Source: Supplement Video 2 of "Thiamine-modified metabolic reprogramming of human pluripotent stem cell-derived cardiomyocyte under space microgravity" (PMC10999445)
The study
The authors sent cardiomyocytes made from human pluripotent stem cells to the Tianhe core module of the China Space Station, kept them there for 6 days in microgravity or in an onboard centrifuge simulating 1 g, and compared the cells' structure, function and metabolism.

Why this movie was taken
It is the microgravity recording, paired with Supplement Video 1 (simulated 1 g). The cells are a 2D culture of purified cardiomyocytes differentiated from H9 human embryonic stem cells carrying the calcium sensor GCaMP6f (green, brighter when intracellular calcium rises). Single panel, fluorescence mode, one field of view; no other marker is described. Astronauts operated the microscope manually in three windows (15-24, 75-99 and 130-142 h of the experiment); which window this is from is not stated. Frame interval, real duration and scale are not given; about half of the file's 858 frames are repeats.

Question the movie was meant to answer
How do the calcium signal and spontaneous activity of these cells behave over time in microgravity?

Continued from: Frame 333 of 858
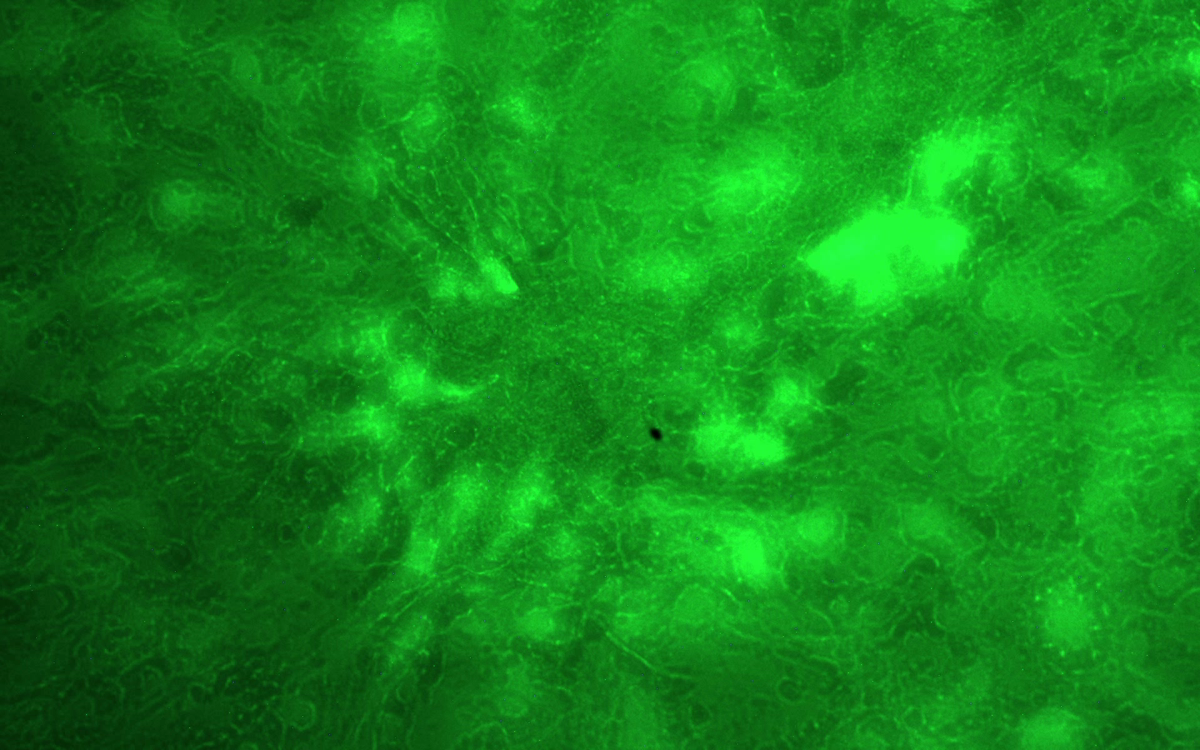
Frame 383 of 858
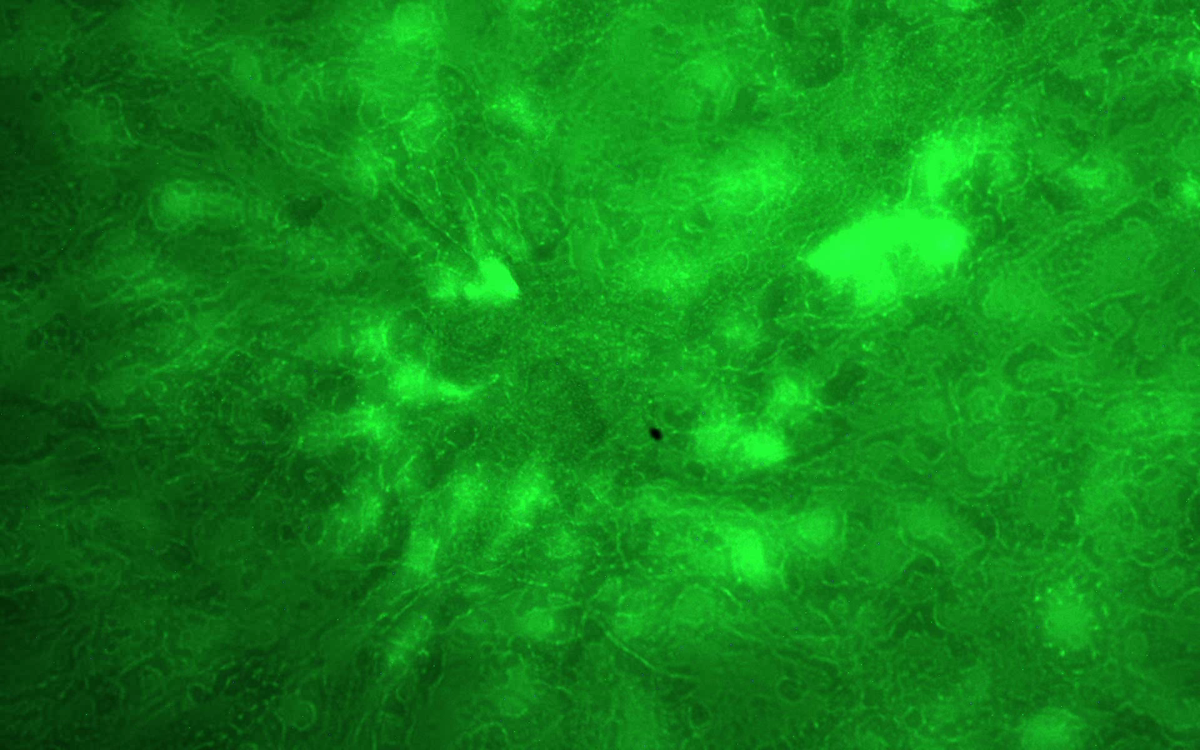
The sheet completes another calcium transient and starts the next, so its automatic rhythm continues. GCaMP6f goes from its low at frame 361 to nearly full brightness by 364, peaks around 364-367 and returns to a low by about 381. Abrupt, probably ryanodine-receptor-driven release is again followed by slower clearance.

Frame 383 shows how broad the leading region is. The wedge-shaped cell, the fan beside it and the sheet beyond have brightened clearly since 381, with the tapering cell slightly behind the wedge, while the tissue around the large cluster and beyond it has barely begun to rise. Excitation therefore probably enters from the wedge side as a broad front and reaches the tapering cell slightly later, although the wedge and tapering cells clip at their peaks, which blurs so small a gap.

The upstroke comes 88 frames after the one at 295 and 306 after that at 77, which fits four and fourteen cycles averaging slightly under 22 frames. The long count supports a steady pacemaker, and offsets of a frame or two between single beats are no larger than the spacing between new images.

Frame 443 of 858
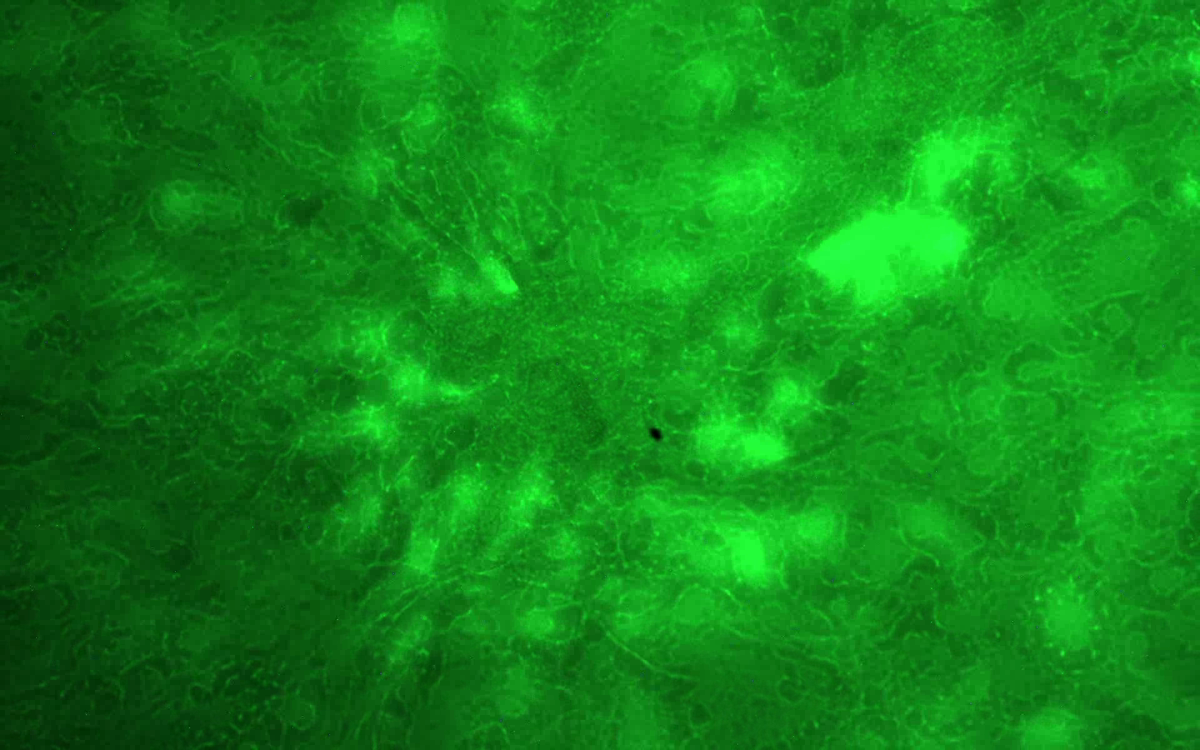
The sheet fires another calcium transient and by frame 443 is well into recovery, so automatic activity persists with no sign of a lost or weakened beat. GCaMP6f is lowest at 427, has risen strongly by 429 and peaks near 432. The cells then take at least four times as long to clear that calcium as most of the release took.

The wedge-shaped and tapering cells are almost fully bright at 429, while cells across the central area still gain until 432. By 440 the fan beside the wedge and the tissue around the large cluster have each lost about two-thirds of their rise, while the clipped wedge, tapering cell and cluster still look brighter. The order of rise agrees with coupled spread from the wedge side, and similar recovery on both sides gives no evidence of slower removal near the cluster. The edge patch again stays dim as its neighbours peak.

Frame 443 repeats the phase at 421. The upstroke looks a frame or two later than two 22-frame cycles after 383 would predict, but that is no more than the gap between new images, and the nineteen cycles since frame 12 still average about 21.9 frames. The pacemaker therefore shows no drift.

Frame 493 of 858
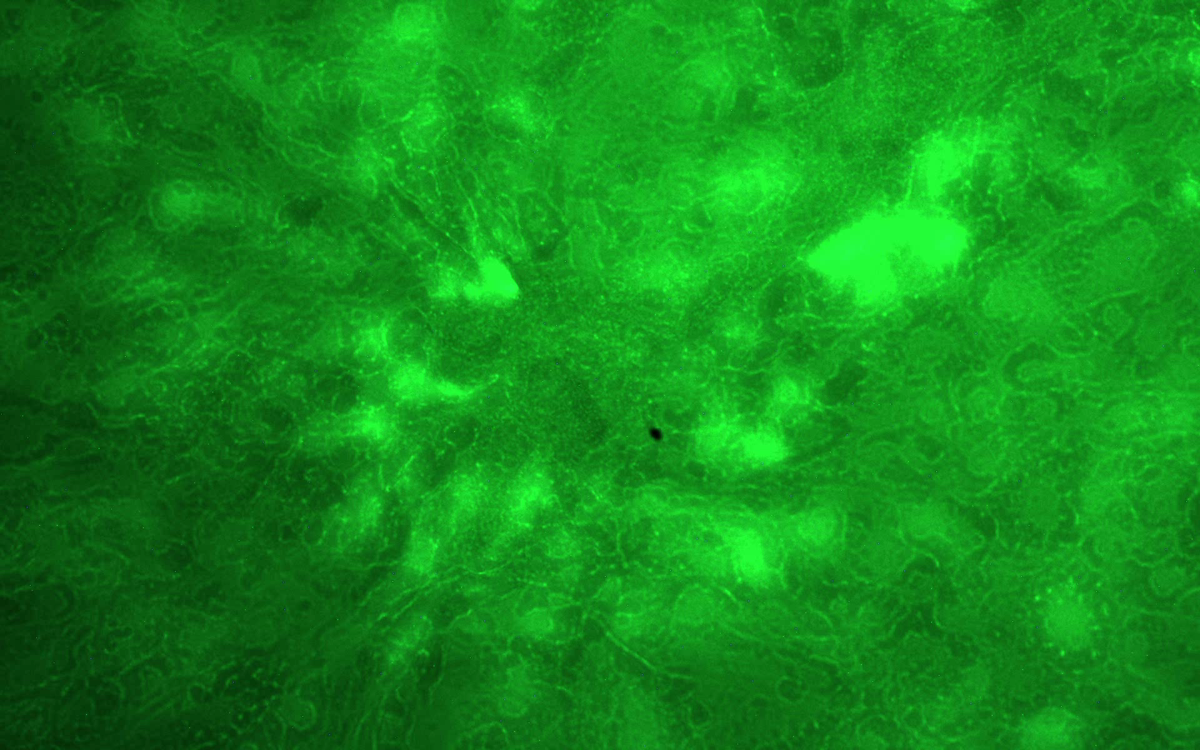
The sheet fires another complete calcium transient and begins the next, so its pacemaking continues undisturbed. At frame 471 the wedge-shaped and tapering cells have surged and the fan is more than halfway up, while the tissue around the large cluster has made only about a quarter of its rise. By 474 nearly the whole field, cluster included, is bright, so the activation lag is at most about one new image. The cells then clear calcium until about 490.

At 493 the wedge flares again, the tapering cell slightly less, and the cluster stays near its low. This repeats the order within the early cells seen at 383, which supports entry from the wedge side.

Upstrokes at 295, 383 and 493 fit 22-frame spacing, and the one at 429 looks a frame or two late only against that grid. The pacemaker cells need not have varied at all: a beat slightly under 22 frames long, caught by a new image about every two frames, produces the same pattern. The steady count suggests that their spontaneous depolarisation, perhaps driven by HCN channels and sodium-calcium exchange, repeats very evenly.

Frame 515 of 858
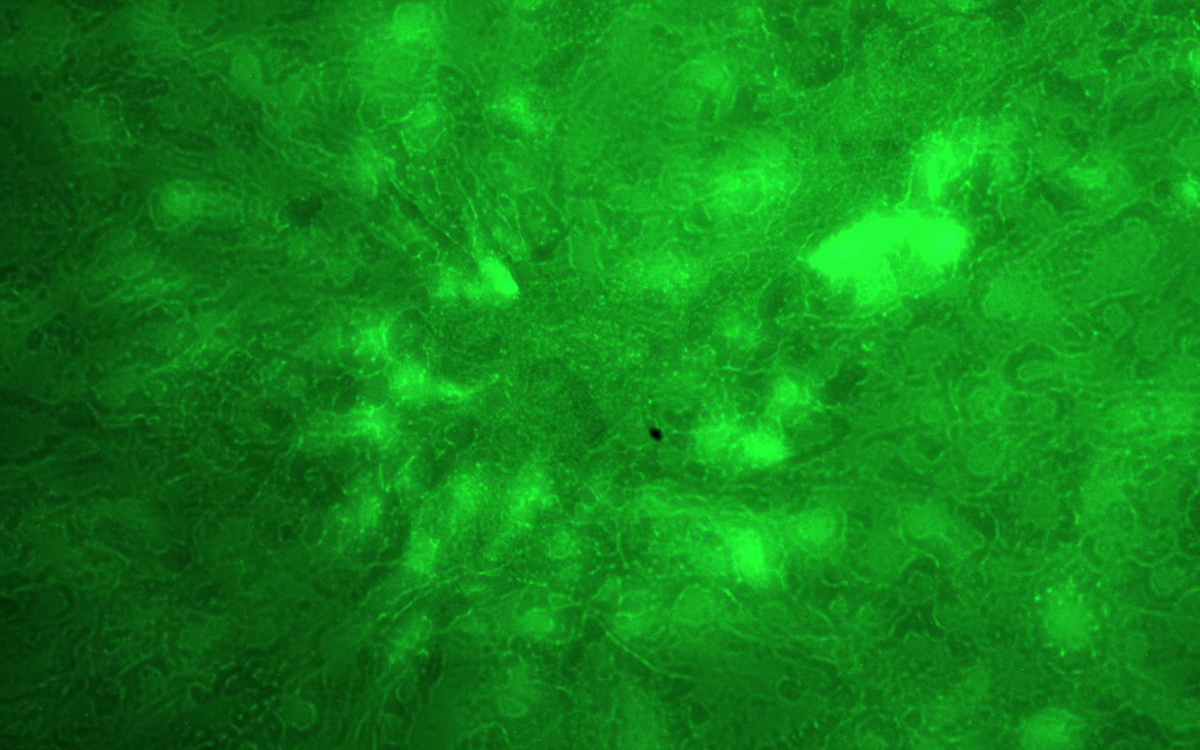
The sheet completes another calcium transient and is just beginning the next, so its automatic rhythm continues. The upstroke begun at frame 493 has become a field-wide peak by 497. The cells then clear calcium in two stages: GCaMP6f drops steeply through about 505, then creeps to its low near 513. A fast fall with a slow tail would be expected if SERCA and the sodium-calcium exchanger remove calcium fastest while it is high, although the sensor's non-linear response and slow unbinding could shape the curve similarly.

By frame 515 the wedge-shaped cell has brightened again and the tapering cell a little less, while the large cluster stays near its low. This wedge-first order again favours excitation entering from that side. The wedge is less bright than it was 22 frames earlier, so this beat was caught slightly earlier in its rise. That is within the spacing between new images and does not establish slowing.

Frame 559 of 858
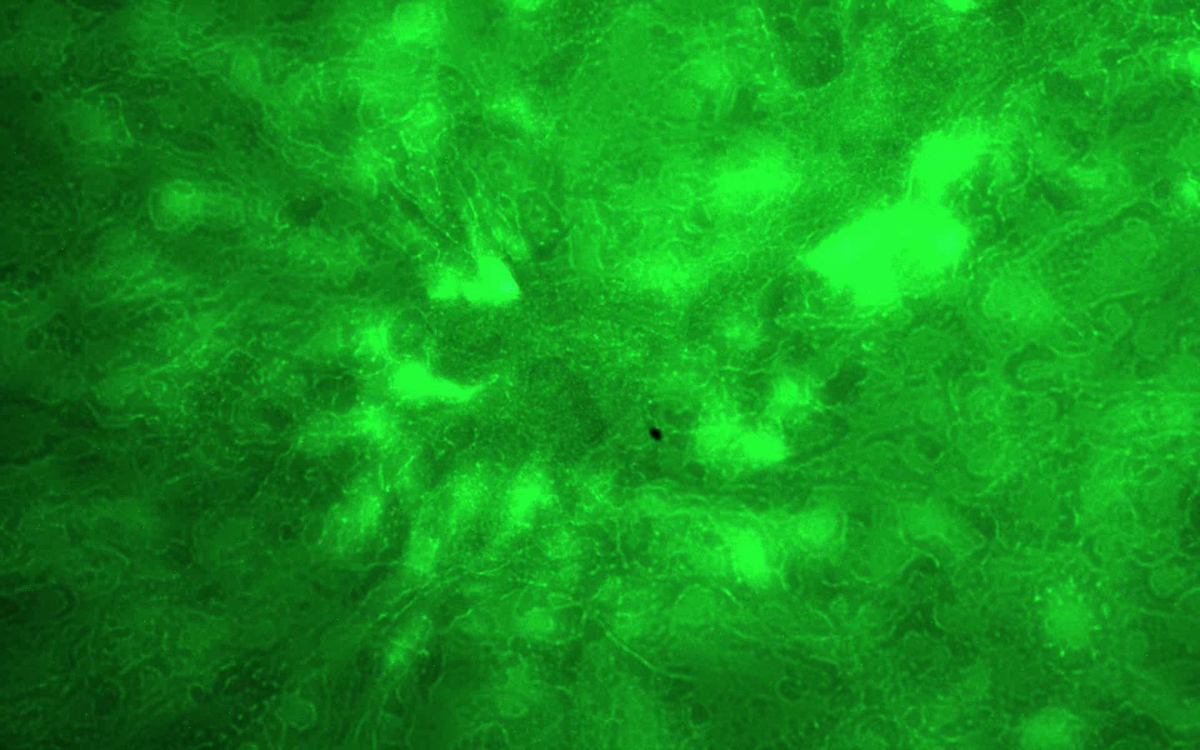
The sheet has fired another full calcium transient and is well into the next upstroke, so it is still beating on its own. Most of the rise has happened by frame 537, GCaMP6f peaks near 540, and the cells have cleared the calcium to a low by about 557. By 559 the wedge-shaped and tapering cells flare almost to saturation and the fan has made two-thirds of its rise, while the tissue around the large cluster has made about a third. Most release therefore takes a few frames, against a dozen or more for removal.

The order is preserved on the way down. By 543 the fan of cells beside the wedge is fading, whereas the cells across the central area remain near full brightness. A lag of similar size at onset and at decay is what coupled spread from the wedge side predicts.

Frame 537 is further into its upstroke than 515 was, and 559 is slightly less advanced than 537. Differences of this size follow from catching a cycle of just under 22 frames with a new image about every two frames, so they give no evidence of jitter or slowing in the pacemaker cells.

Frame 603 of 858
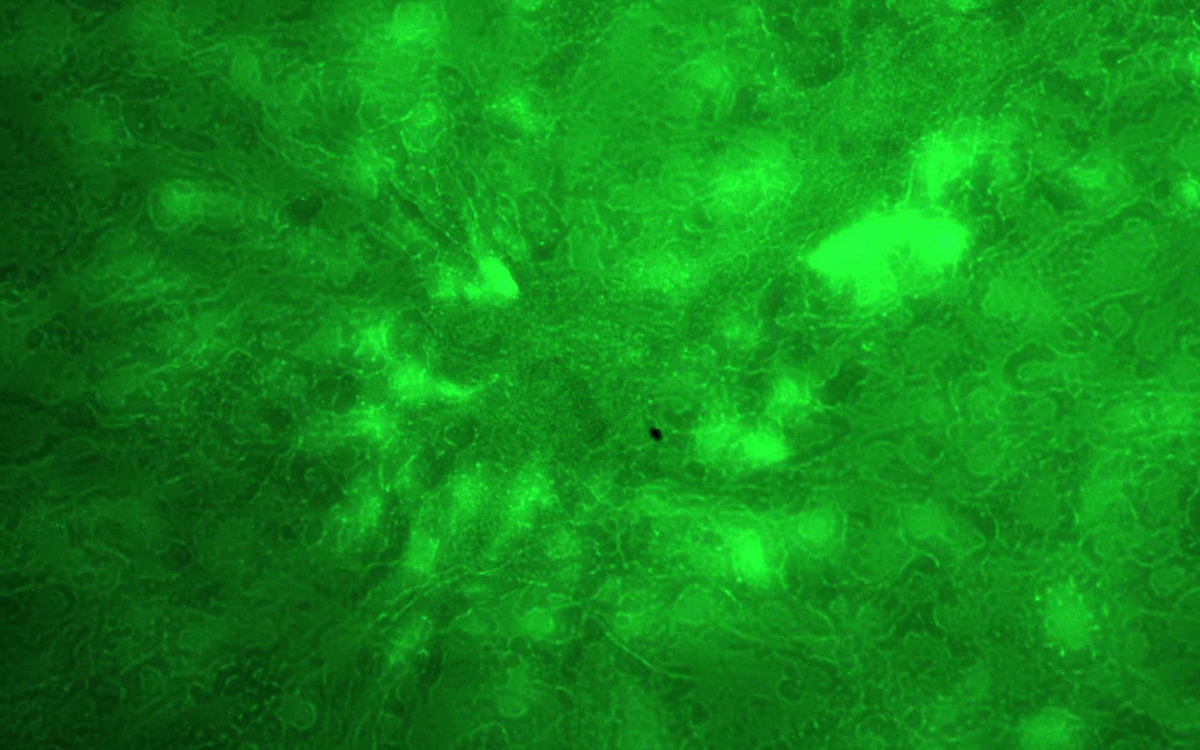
The sheet has fired two more times and is starting another beat, with no real change of pace. The wedge-shaped and tapering cells are less advanced at frame 581 than at 559, and less again at 603, where the wedge has flared and the tapering cell risen less while the large cluster is still near its low.

This apparent lateness is expected from a perfectly steady beat. The cycle is slightly shorter than 22 frames, but new images come only about every two frames, so successive upstrokes seem to slip later by a fraction of a frame and then jump back. Frame 603 looks much like 515, four cycles earlier, and the twenty-seven cycles since frame 12 average about 21.9 frames. The pacemaker cells therefore probably depolarised at the same rate throughout.

Within the beat, GCaMP6f peaks near 584, drops steeply to about 592 and reaches its low around 601, so release and clearance keep their earlier pattern. The wedge side again leads, consistent with excitation entering from there.

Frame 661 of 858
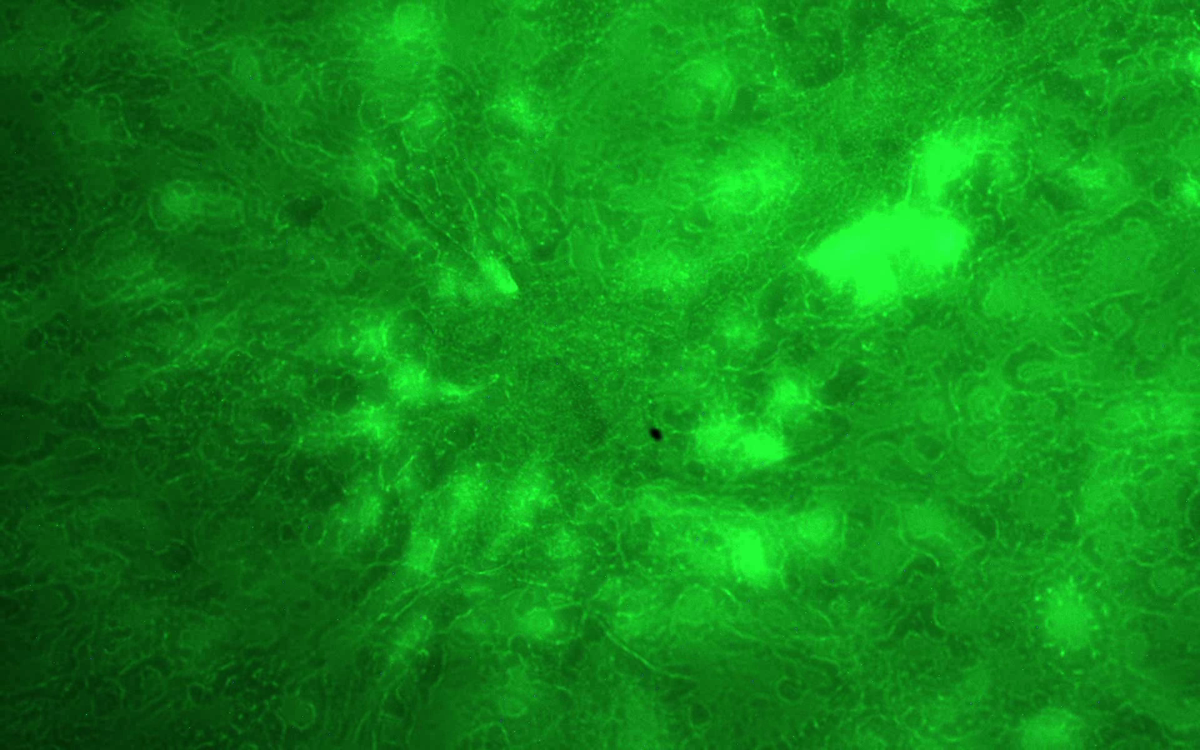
The sheet keeps beating without slowing, and by frame 661 its cells are near the end of clearing another transient. GCaMP6f is lowest near frame 645, and by 647 the wedge-shaped and tapering cells have both flared and the fan has made about three-quarters of its rise, while the tissue around the large cluster is about halfway up. This upstroke is caught further along than the one at 603, two cycles earlier, as expected when a steady beat is sampled by images about two frames apart. Frame 661 closely repeats the phase at 639.

At the frame 650 peak, cells on both sides of the granular central area are bright while the area itself brightens little. Excitation therefore either passes through it electrically with little visible calcium release, or travels around it through the surrounding coupled cells; these frames cannot distinguish the two. The signal drops steeply until about 657, then more slowly, with the fan slightly ahead of the tissue around the cluster.

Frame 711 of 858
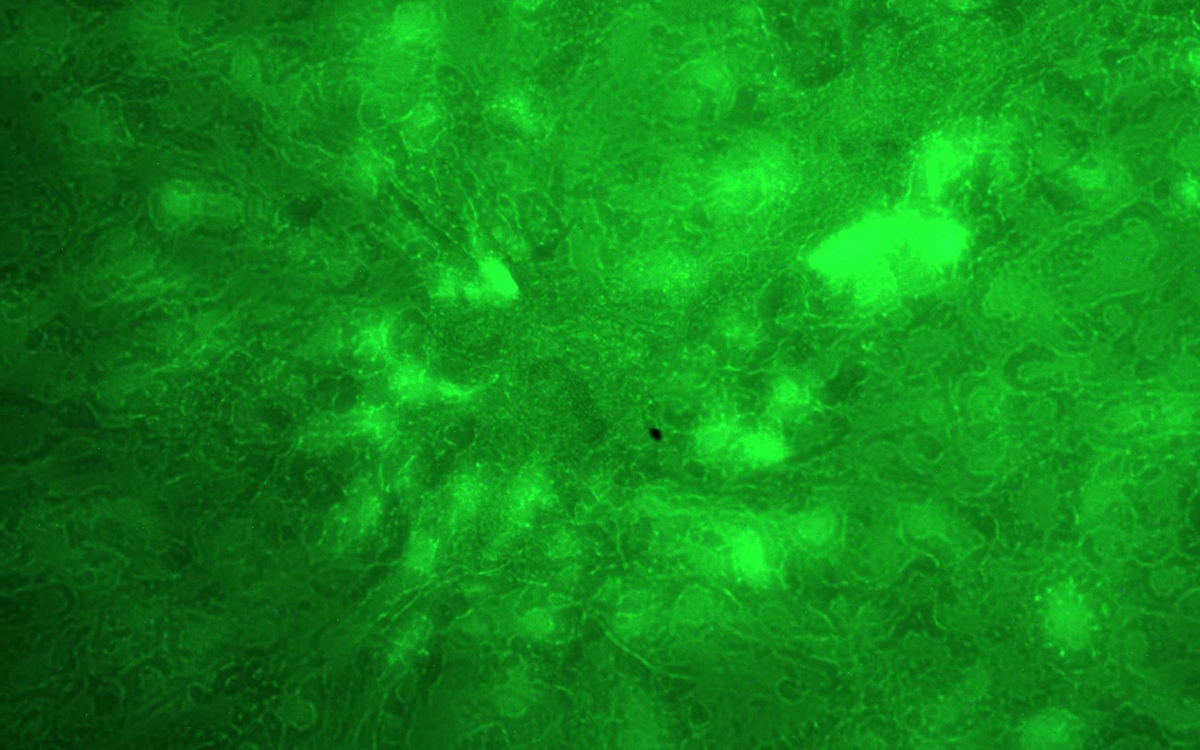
The sheet has kept its rhythm and is starting another beat, still with no sign of slowing. Frame 711 closely resembles 603, 108 frames or about five cycles earlier. It is caught slightly less advanced than 689, a difference smaller than the gap between new images, so the pacemaker shows no measurable variation here.

In the preceding beat, the wedge-shaped cell has flared by 689, the tapering cell slightly less, and nearly the whole field is bright by 692. The fan beside the wedge has levelled off by 695 and falls by 697, while cells across the central area still gain at 695, again consistent with coupled spread. Calcium falls steeply from 697 to 703, then slowly to a low near 709.

Between beats, at 703-709, no cell visibly flares out of turn. Both sides only fade, so there is no sign of the spontaneous store release that overloaded cardiomyocytes can show, although small sparks or brief events could be missed. At 711 the wedge leads again.

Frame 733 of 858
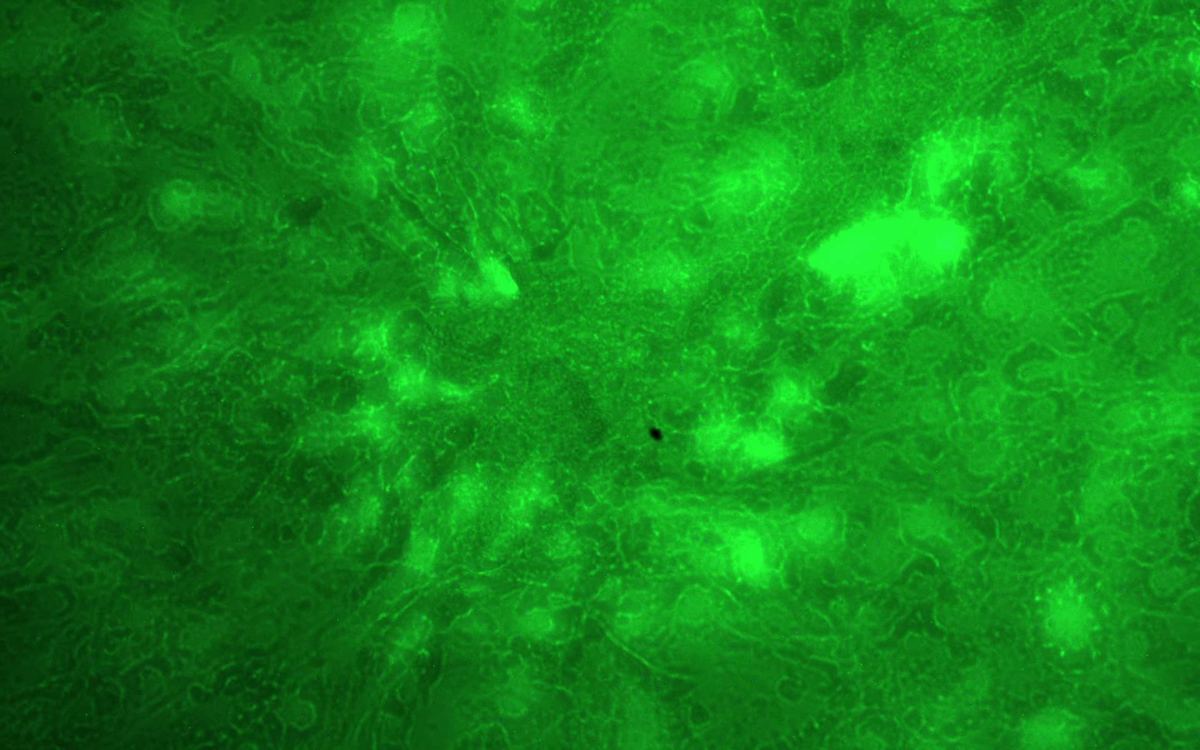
The sheet completes another calcium transient and is only on the verge of the next. The wedge-shaped cell has just begun to brighten at frame 733, and both it and the tapering cell are less advanced than at 711, which itself lagged 689. As at 581-603, this small slip is what a steady cycle of just under 22 frames looks like when a new image arrives about every two frames. Frame 733 still resembles 515, ten cycles earlier, so the pacemaker cells show no slowing.

Release and clearance keep their pattern: GCaMP6f is near its field-wide peak by 715, falls steeply between 718 and 722, then creeps to its low near 731.

The cells also move, though by less than is easily seen. Fine texture near two sides of the field shifts by about half a pixel at 713-717 and slides back by 727, then shifts the same way at 735-737, while a fixed speck on the image stays put. The calcium swing therefore probably drives a weak contraction, with firm attachment keeping the shortening small. Force cannot be read from this.

